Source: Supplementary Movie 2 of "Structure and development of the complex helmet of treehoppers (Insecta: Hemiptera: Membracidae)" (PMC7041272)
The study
The authors examine the helmet of treehoppers, an enlarged pronotum (the dorsal part of the first thoracic segment) whose adult shape varies greatly between species. They use micro-CT, scanning electron microscopy and paraffin sections, mainly in Antianthe expansa, to describe the adult helmet and how it develops during the last nymphal instar.

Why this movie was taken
It is one of five films of the final (imaginal) moult, each of a different treehopper. This one shows Bocydium sp. Late final-instar nymphs collected in Costa Rica were brought indoors and filmed with a hand-held-type digital video camera (Canon iVIS). It is a single ordinary colour view of an untreated, unlabelled animal on a plant; colours are natural or due to lighting, not markers. About 30 min is compressed into 27 s, so each distinct image is roughly 5 s apart. There is no printed clock or scale bar.

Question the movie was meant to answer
What happens to the shape and size of the body and the helmet during the moult from nymph to adult, and over what time?

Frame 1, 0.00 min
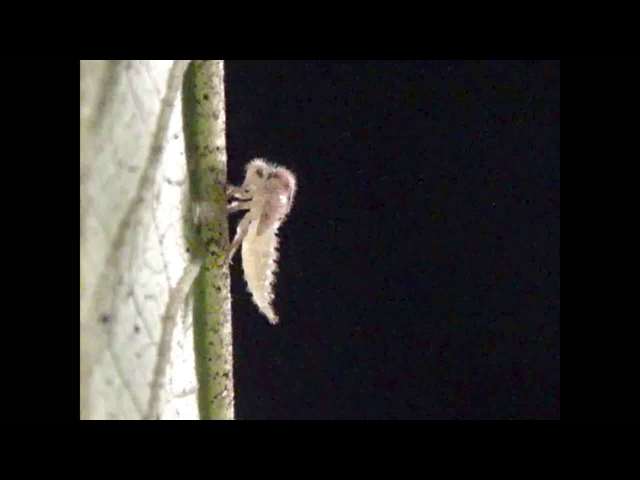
The animal is a last-instar *Bocydium* nymph close to its final moult, and its adult body is presumably already packed inside the nymphal skin. In insects generally, the epidermis detaches from the old cuticle (apolysis) and secretes a larger, soft, folded one beneath it. Falling ecdysteroid and ecdysis hormones then trigger the muscle contractions, air swallowing and haemolymph pressure that split the old skin along the dorsal midline. The same pressure unfolds the new cuticle before it tans and hardens.

The helmet is an outgrowth of the pronotum. In adult *Bocydium* it is an elaborate structure of stalked globes and a long rear spine, so the film asks how so large a form emerges from so small a nymph, and how fast.

At this point the nymph is still enclosed. It clings head-up to the stem by its legs, with the abdomen hanging free, a stance that would let the shed skin serve as an anchor. Its pronotum is only a compact, bristly hump behind the head, the wings are short pads over the front of the abdomen, and the pale abdomen bears a row of dorsal projections. No split is visible. The pinkish thorax may be adult tissue showing through the cuticle, but nymphal pigment could look the same.

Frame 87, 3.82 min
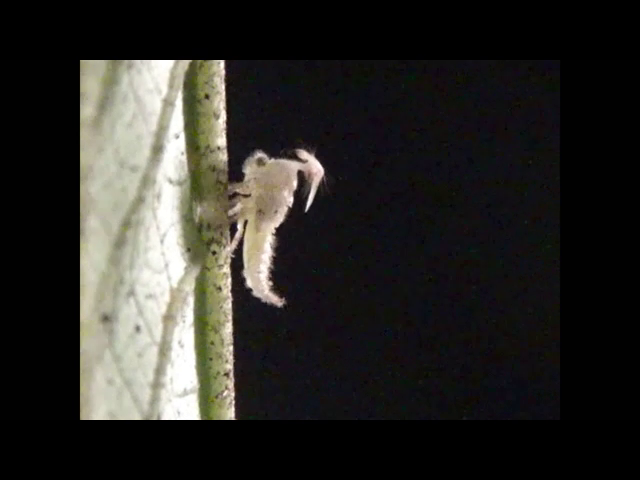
Ecdysis has begun, and the adult helmet is the first part to emerge. Over roughly the first minute the thorax swells and pushes the nymphal pronotum backward into a peak. Long fine setae project from that peak by about 1.1 to 1.4 min, so the skin has already given way there, presumably along the dorsal midline although the slit itself is not resolved. A smooth, pale part of the helmet then bulges out slowly until 1.95 min, and within the next 5 s the rear spine springs free as a pointed hook. By 3.8 min the helmet stands on a narrow neck above the back, with a small lobe and setae that may belong to the still-collapsed globes.

This is far too fast for cell growth, so preformed, folded cuticle is probably being pushed out under haemolymph pressure. The sudden release suggests that the spine was held bent beneath the skin until its tip slipped clear. The abdomen looks shorter and its tip curls dorsally, consistent with muscle contraction driving fluid forward. The legs still grip the stem, and the head, wing pads and abdomen remain in nymphal skin. The pink tint now lies mainly in the emerged helmet, favouring adult tissue as its source.

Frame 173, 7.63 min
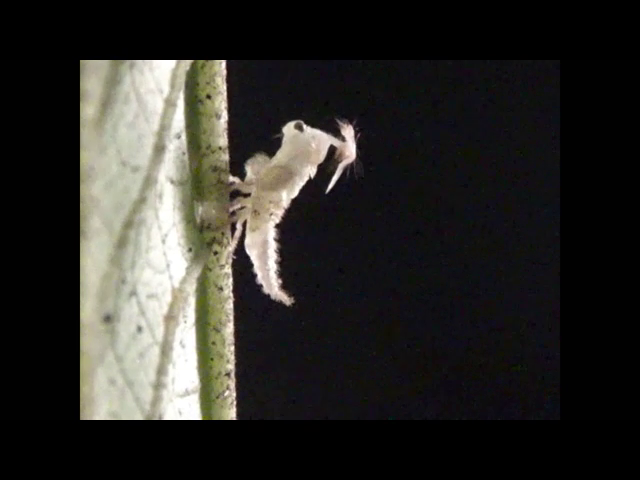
The adult is now drawing its head and front thorax out of the nymphal skin, with the helmet leading the way. The eye darkens at about 4.4 to 5.1 min as it clears the old cuticle that had veiled it. The head then slides steadily upward and away from the stem, leaving the empty nymphal head capsule as a translucent bump above the legs. The smooth, pale thorax follows, arching backward.

The nymphal legs stay fixed to the stem, so the old skin does serve as an anchor. The abdomen loses its yellowish tint and looks thinner, which suggests that body contents are moving forward out of its skin. Waves of abdominal contraction probably drive this, as in other insects, though single waves are not resolved.

The helmet changes far less than the body moves. Its front lobe and tuft of setae rise, but the rear spine barely lengthens and no rounded globes are visible, so most inflation is apparently still to come. No adult legs or expanded wings are free yet.

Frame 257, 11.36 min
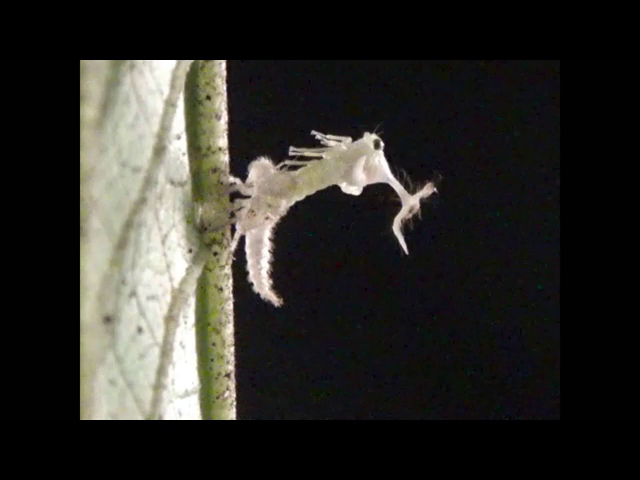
The adult has now pulled its legs and folded wings out of the nymphal skin and leans back, held mainly by the abdominal tip still inside the old cuticle. Until about 9.5 min it slides out gradually, exposing a smooth thorax and then a greenish, segmented abdomen. The legs lie stretched along the underside at 10.1 min. By 10.7 min at least two pairs project freely, and the front pair then looks more flexed. Arching backward probably helps draw the legs from their sheaths, and leaning clear of the stem gives the soft limbs room to move and begin stiffening. The empty nymphal legs keep their grip.

The wings remain short, thick lobes, so they have not yet been inflated.

The helmet's stalk lengthens and its rear spine becomes somewhat longer and straighter, consistent with haemolymph pressure beginning to unfold preformed cuticle, although the changing viewing angle exaggerates or hides some of this. The setose lobes are still collapsed, with no rounded globes.

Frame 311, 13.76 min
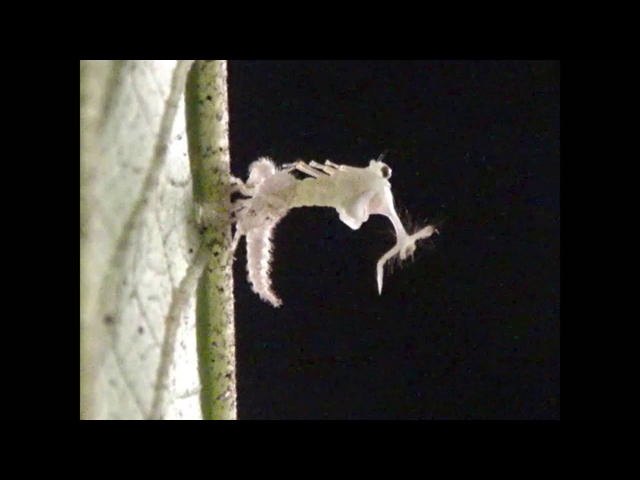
The adult has almost stopped withdrawing from the old skin and is now resting while the slower expansion of its appendages begins. The abdominal tip stays anchored in the nymphal skin, and little more abdomen is exposed. The body sinks from a raised arch to nearly horizontal, probably as gravity bends a soft cuticle and the muscles holding the arch relax.

The legs are not passive: they draw in against the underside, one reaches out again at about 12.6 min, and then they fold back. The pause may let the legs stiffen enough to grip, although hardening itself cannot be seen. It may also serve other ends: cicadas gulp air while bent backward (PMC10113369), and the bug Rhodnius goes quiet late in ecdysis while the linings of its foregut and tracheae are shed (PMC3817380). The film shows neither.

The helmet's rear spine lengthens modestly, by roughly a tenth, its stalk lengthens a little, and the wing lobes become somewhat larger and more pointed. Haemolymph is probably being pushed into both, though the tilting body alters their apparent size. The helmet's setose lobes remain collapsed, so its globes have yet to inflate.

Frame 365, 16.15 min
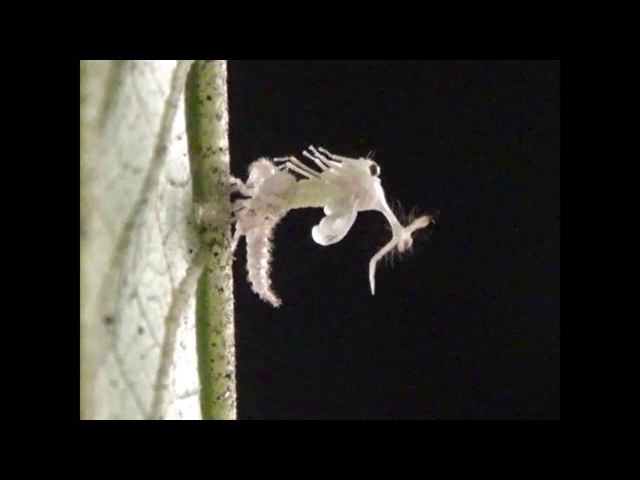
The adult is now inflating its wings, while the helmet's rear spine lengthens more slowly. The crumpled wing lobe rounds out slowly until about 15.4 min, then lengthens quickly toward the abdomen into a smooth, translucent paddle. Haemolymph is probably being forced between the wing's two soft layers, flattening folds in cuticle already made; growth by cell division could not work this fast. Over the same last minute or so the head draws slightly back toward the shed skin, which fits abdominal contraction raising the pressure, although a small bend of the body would look similar.

The legs swing away from the underside and spread from about 15 min, so their muscles are working and their cuticle is probably stiffening, though they do not yet grip anything. The abdominal tip stays anchored in the nymphal skin.

The helmet's spine gains a little over a tenth in outline, steadily through the interval. The gain lies between the stalk and the bend, while the tip beyond the bend keeps its length, so the spine is probably being filled from its base, although a slow turn of the body could add to the effect. The setose lobes remain collapsed. Either pressure reaches them later or their cuticle resists unfolding longer than that of the wing and spine.

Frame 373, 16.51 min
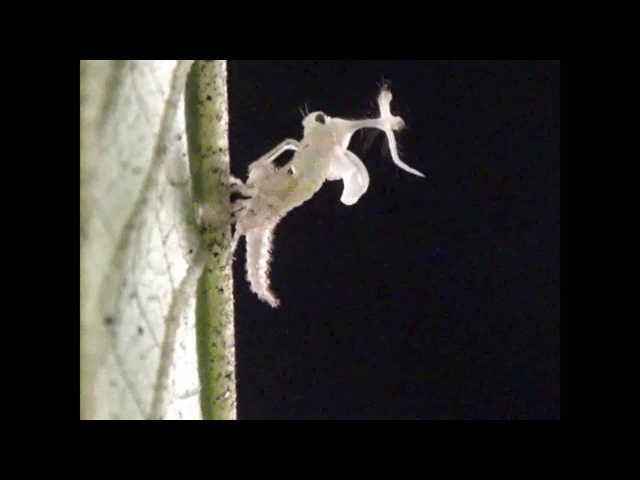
The adult has ended its backward hang with an active sit-up, bringing its legs onto the shed skin. The thorax lifts within the first 5 s with the front legs held clear, sags slightly, and then within about 20 s of the start swings up and toward the stem. The legs then bend and reach the empty nymphal head and thorax, where they appear to take hold. Such speed points to muscle contraction, probably of the ventral body wall, rather than slow inflation. Legs that can bend and reach this way support the idea that the preceding rest let them stiffen. The new hold probably gives the adult a brace for drawing out its abdominal tip, which still seems enclosed.

The helmet turns with the thorax almost as one piece, so its stalk already resists bending although its setose lobes remain collapsed. The wing changes mainly in orientation, with no clear enlargement.

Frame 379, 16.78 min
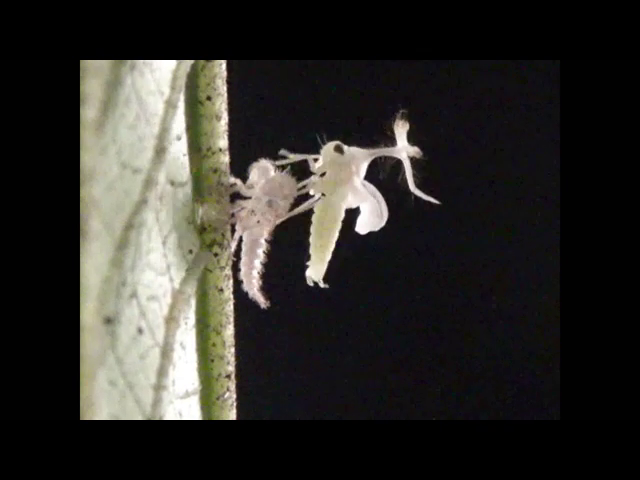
The adult has completed ecdysis: its abdomen is free and its legs alone now hold it to the empty skin. It first drew its head and thorax closer to the stem, with the front legs sharply bent, until about 16.7 min. Within the next 5 s or so the legs straightened, the body moved away from the skin, and the whole tapering abdomen came out and swung down. The leg muscles probably pushed against the anchored skin while the abdomen flexed to pull itself free, although the withdrawal itself falls between frames. Cicadas likewise snap forward to pull the abdominal tip from the old skin (PMC10113369). Legs that bear this load must have become fairly stiff, which strengthens the case that the long backward hang was a hardening pause.

The small projections at the abdominal tip may be terminal or genital parts, or shreds of lining.

The helmet and wing keep essentially the same form through the manoeuvre, and the setose lobes remain collapsed. Shedding therefore ends well before the adult shape is reached, so most globe and wing expansion must follow it.

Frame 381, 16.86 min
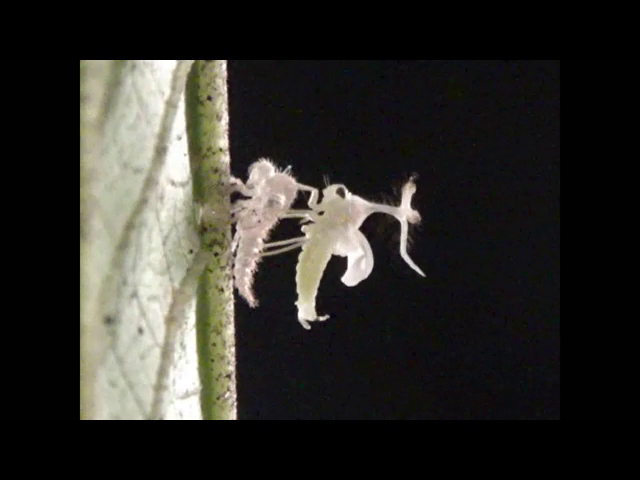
The freed adult is shifting its footing, stepping rearward along its empty skin to hang from a lower, wider grip. Within about 5 s the whole body drops to lie opposite the nymphal abdomen. The front legs, which had reached out over the shed head, now bend onto the back of the empty thorax, while the slender hind legs extend to the shed abdomen. Moving several legs so quickly points to coordinated muscle action, probably helped by gravity, rather than passive slipping. The shed abdomen swings closer to the stem, as expected if the adult's legs are pushing against it.

This stance keeps the body clear of the skin, with wings and helmet unobstructed, probably ready for expansion. The wing pad still shows a dent, so it is soft and incompletely unfolded. The helmet tilts with the thorax and keeps its collapsed setose lobes. The processes at the abdominal tip spread further apart but remain attached, slightly favouring terminal parts over shreds of lining.

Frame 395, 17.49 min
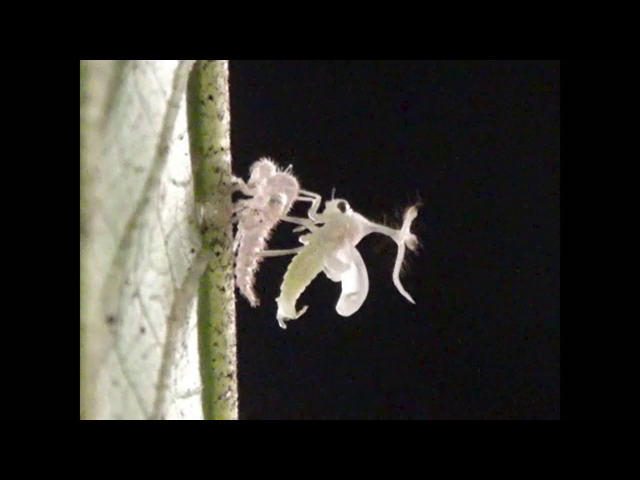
The adult's wings have resumed inflating now that it hangs free, while its helmet holds still. The forewing lengthens steadily, by roughly a fifth to a quarter in under 40 s, with little widening. Its dent shrinks and comes to lie nearer the tip, which suggests that haemolymph entering from the thorax opens the folds from base to tip. A second lobe, probably the hindwing, becomes clearer between the forewing and abdomen, although the body's turning may partly expose it.

Between about 16.95 and 17.15 min the body tilts and the abdomen swings toward the shed skin, then holds still. The legs keep their grip, so this looks like an adjustment that gives the wings room to hang and extend.

The helmet's rear spine keeps its length once the body is still, and the setose lobes stay collapsed. Since wing and helmet presumably share the same haemolymph, pressure alone may not set the order; differences in cuticle stiffness, folding or local flow probably matter too.

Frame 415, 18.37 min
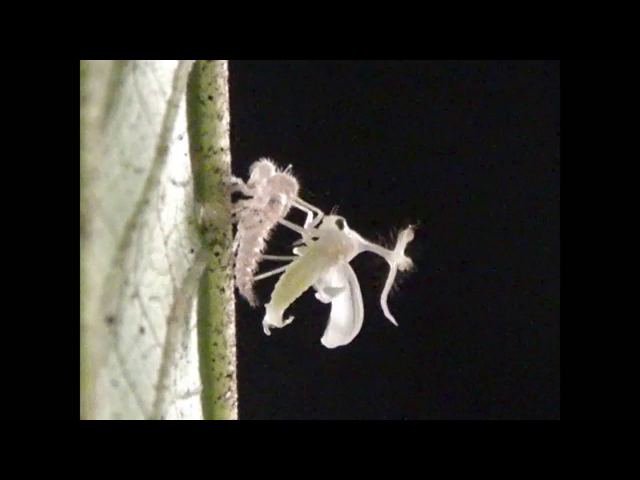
The adult keeps inflating its wings, and the forewing is now opening right out to its tip. While the body holds still until about 18.2 min, the forewing lengthens steadily, reaching roughly a quarter longer by the end with much less widening. The dent near its tip flattens and is gone by about 18.1 min, which supports filling from base to tip. A lengthwise crease or vein then shows along the outer margin, so the membrane is probably still partly folded along its length, which could explain why width lags. The probable hindwing lobe beneath is also more exposed, and may be expanding.

Between 18.24 and 18.37 min the adult lowers itself on the shed skin: the front legs reach out further, a second slender hind leg comes into view braced against the shed abdomen, and the body sinks and turns.

The helmet's rear spine keeps its length. Its setose lobes look slightly different only as the body turns, and no globes have formed.

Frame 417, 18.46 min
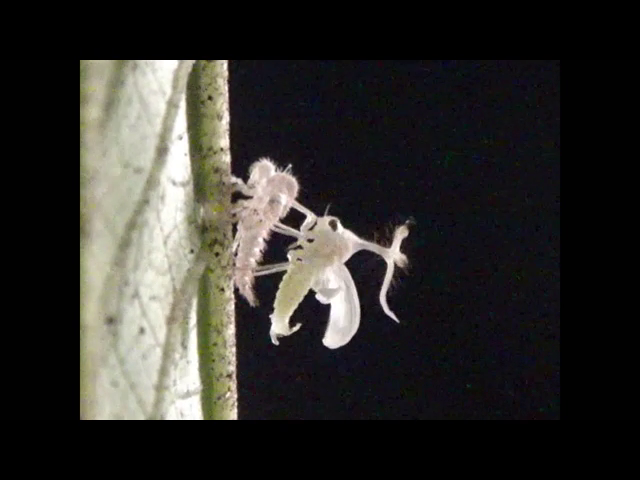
The adult is still settling its stance, and this brief shift continues the repositioning of the previous few seconds with no measurable inflation. Within about 5 s the abdomen swings away from the shed skin to hang more nearly straight down, while the head and thorax move slightly toward it. The legs keep their hold on the empty thorax and abdomen. The left and right legs of each pair now almost overlap, and the leg bases are clearer, so the body has probably also rolled into a truer side view. Leg muscles probably drive this, with gravity helping the abdomen down.

The forewing keeps its length and its lengthwise crease, and its slightly narrower look fits the body's turn. The hindwing lobe likewise shows no clear growth. The helmet's stalk, spine and collapsed setose lobes are carried along with the thorax without changing form, so its globes are still waiting to inflate.

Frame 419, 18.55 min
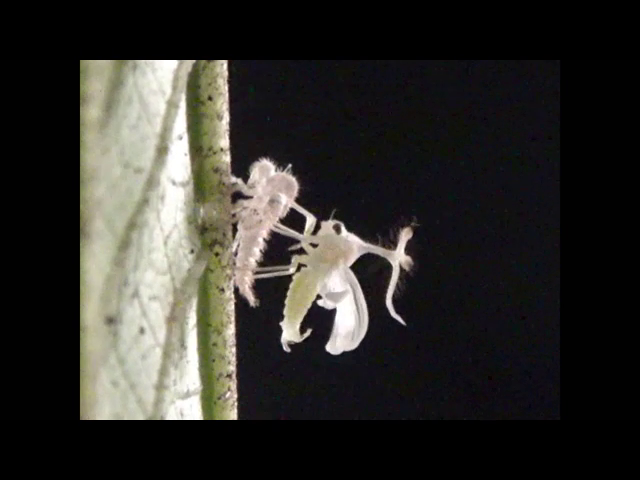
The adult is still adjusting its stance, now pushing its body away from the shed skin without giving up its hold. Within about 5 s the head, thorax and abdomen move outward and slightly down together, while the leg tips stay on the empty thorax and abdomen. The front legs separate from the head, and the upper segments and knees of the hind legs come clear of the body. Partial straightening of the legs by their muscles, with gravity pulling the body down, would explain this. It probably gives the soft wings and helmet more clearance.

The forewing barely lengthens, but several lengthwise furrows now show where one crease was clear, and its end looks broader and shallowly notched. Pleats may be starting to open across the wing, which would fit width lagging behind length, but a slight roll of the body could also expose them. The hindwing lobe keeps its form. The helmet's stalk and spine move with the thorax, and its setose lobes remain collapsed.

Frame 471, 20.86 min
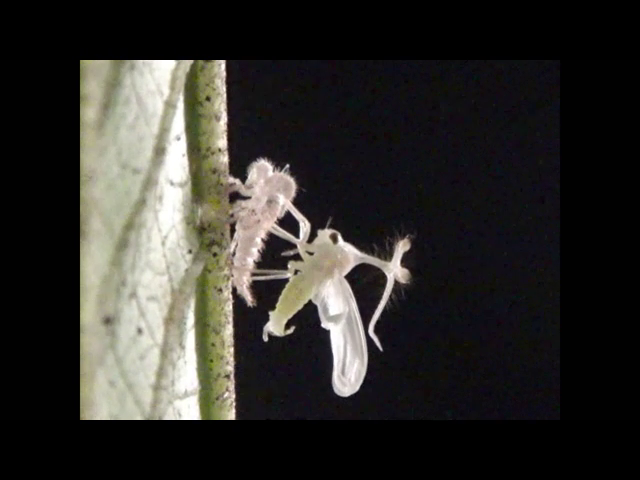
The adult has largely stopped shifting and is inflating its wings again, and its helmet has resumed expanding after a pause. By about 18.7 min its abdomen has swung back toward the shed skin, opening a gap around the hanging wings; after that it holds a nearly fixed grip.

The forewing lengthens steadily, by roughly 35-40% in 2.3 min, with almost no widening. Its notched end becomes smooth and rounded by about 19.7 min, while lengthwise furrows persist. Haemolymph has therefore probably opened the tip folds, leaving the lengthwise pleats for later. The probable hindwing lobe also extends modestly.

The helmet's rear spine becomes about a fifth longer, mostly from 19.2 min on. Nearly all the gain lies between the stalk and the bend, which straightens, while the piece beyond the bend gets no longer and becomes a shorter, sharper hook. This suggests that the spine too unfolds from base to tip. Its setose lobes look more rounded and knob-like, possibly the first filling of the globes, although they remain small. Wing and helmet now expand together, with the wings faster.

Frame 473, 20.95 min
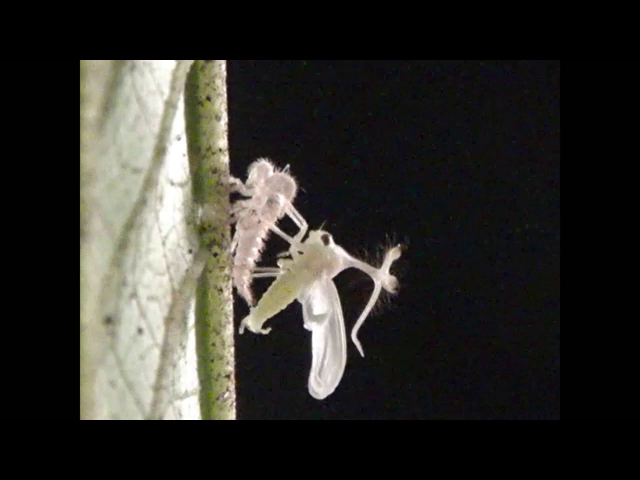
The adult makes another brief postural adjustment, drawing its body toward the shed skin, while inflation makes no measurable progress over these 5 s. The hind body moves furthest: the abdomen swings until its tip lies just beneath the end of the empty nymphal abdomen, while the head shifts less. The legs keep their hold, and the exposed spans between body and skin shorten, so leg flexion, stronger in the hind pairs, probably pulls the body in as the abdomen swings. A swing this quick fits muscle action rather than slow filling. It may keep the abdomen clear of the hanging wings, but its purpose is uncertain.

The forewing keeps its length and lengthwise furrows. The helmet tips downward with the thorax, and its spine keeps its length and its bend near the tip. The setose lobes stay small and knob-like, so their slightly altered outline is best explained by rotation. The abdomen looks a little longer, but the turn could account for that too.

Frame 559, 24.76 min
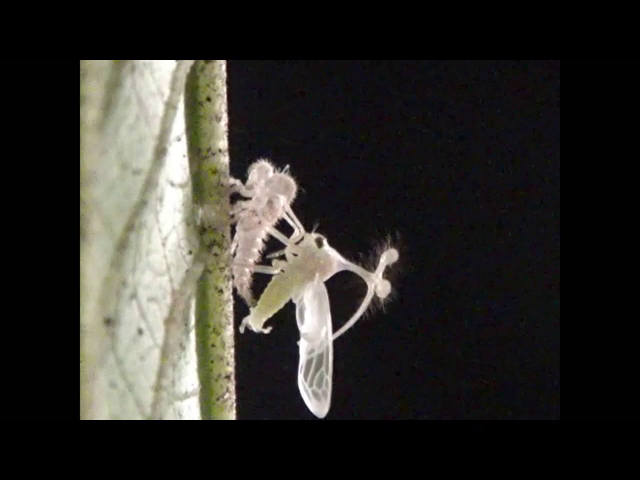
The adult's forewing is nearing full length, and its helmet is now rounding out into the adult globes. The forewing lengthens by about 15%, nearly all before 22.9 min, and then stalls. Its tip tapers, and from about 22.5 min its outer half clears into transparent panels between branching veins. The two wing layers are probably flattening together as the membrane smooths and haemolymph becomes confined mainly to the veins; cicada wings clear from opaque in a similar way as their layers seal (PMC10113369). The inner half stays milky, probably in part because a hindwing lies behind it. The wing has not widened, so some of the lengthwise furrows were probably veins. The probable hindwing lobe extends a little beneath.

The helmet's setose lobes fill gradually, becoming distinct small spheres, one on a short stalk, by 24.8 min; the stalked one widens by about a quarter. This confirms that the collapsed lobes were globes in waiting. The rear spine gains a few per cent more by about 21.6 min, still on the base side of its bend, and the hooked tip remains when the wing begins to hide it at about 22 min. Only the smooth, arched base side stays in view afterwards, so whether the hook straightens is unknown, as is the final length.

The legs hold nearly the same grip throughout. Globe rounding therefore continues after wing lengthening slows.

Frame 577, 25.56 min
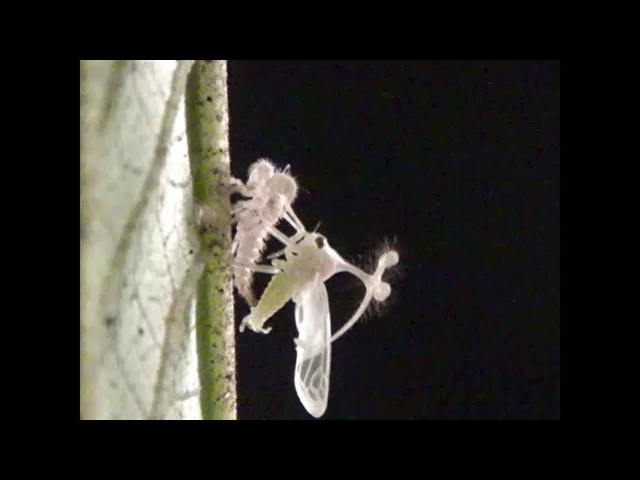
The adult is close to a plateau: over these 48 s it holds its grip, and its body, spine and forewing gain no clear length. The forewing's unfolding is probably almost complete. The wing blade swings slightly toward the stem and back early on as the abdomen dips and recovers, a small postural movement that leaves no lasting change of shape.

The helmet's globes are not quite finished: the stalked one widens by a few per cent and both stay round, while the visible part of the rear spine keeps its smooth arc. Haemolymph pressure is probably still filling these soft parts, and may be holding them open while the cuticle begins to stiffen, but no darkening shows tanning.

Where the forewing's milky inner half ends, two small blunt projections stand out at its margin early in the interval. They are probably the curled tips of wings lying behind it, not yet fully unfolded.

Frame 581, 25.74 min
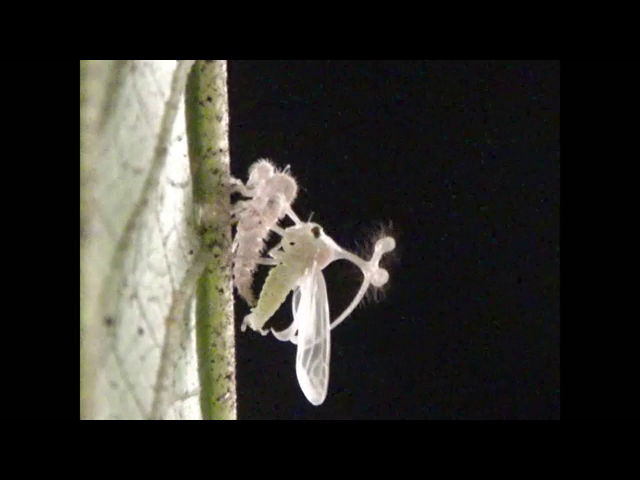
The adult pulls itself closer to its shed skin and swivels its wings, with no measurable inflation in these 11 s. The exposed spans of its legs shorten as the head and thorax rise, while the abdominal tip stays nearly in place, so leg flexion probably drives the move, perhaps with some bending of the abdomen.

The forewing turns briefly almost edge-on by 25.65 min, then swings partly back with its length unchanged. Its brief whitening reflects that angle, not a change in the membrane. The blade swings without buckling, so it already keeps its shape, either through stiffening or internal pressure.

The turn uncovers a pale wing blade behind the forewing, ending in a hook that curves up toward the abdominal tip, with a second blunt end beside it. The hook continues this blade, so it is most likely a wing tip still curled from its folded state. The helmet's rear spine passes behind the forewing on the other side and does not reappear, so its tip stays hidden. The globes stay round and unchanged.

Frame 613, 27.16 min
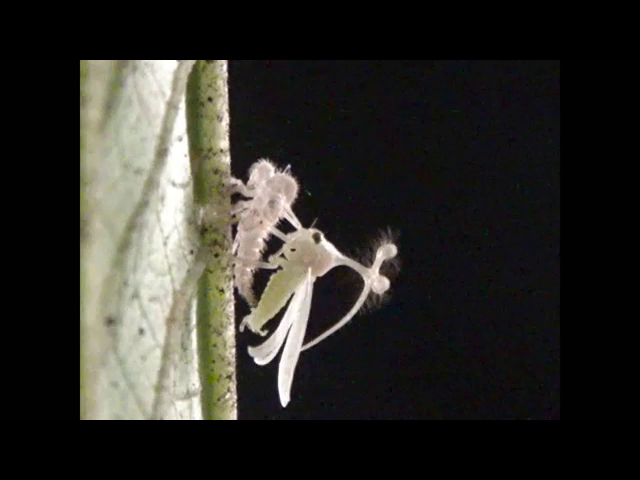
The adult is separating and turning its wings, while wing length and helmet form come close to a plateau. Until about 26.9 min it holds its grip, and the hooked wing tip near the abdomen slowly draws clear of the forewing. Within the next 13 s or so the forewing swings toward the abdomen and turns nearly edge-on, without losing length, and shorter, pale blades with two curled ends stand apart behind it. These are probably two overlapping wings, perhaps including a hindwing, whose tips have yet to unfold. Thoracic muscles probably rotate the wing bases, perhaps helped by a slight body roll. The forewing swings without crumpling, so it is holding its shape, but its narrowness reflects angle.

The turn also uncovers more of the helmet's rear spine as a long smooth arc. The exposed part alone is about a tenth longer than the whole spine appeared when its tip was last in view, so the spine has probably kept lengthening behind the wing. It does not reappear in the gap beyond the forewing, so its tip lies hidden close behind that blade. The globes widen slightly until about 26 min and then stay the same, with no visible tanning.

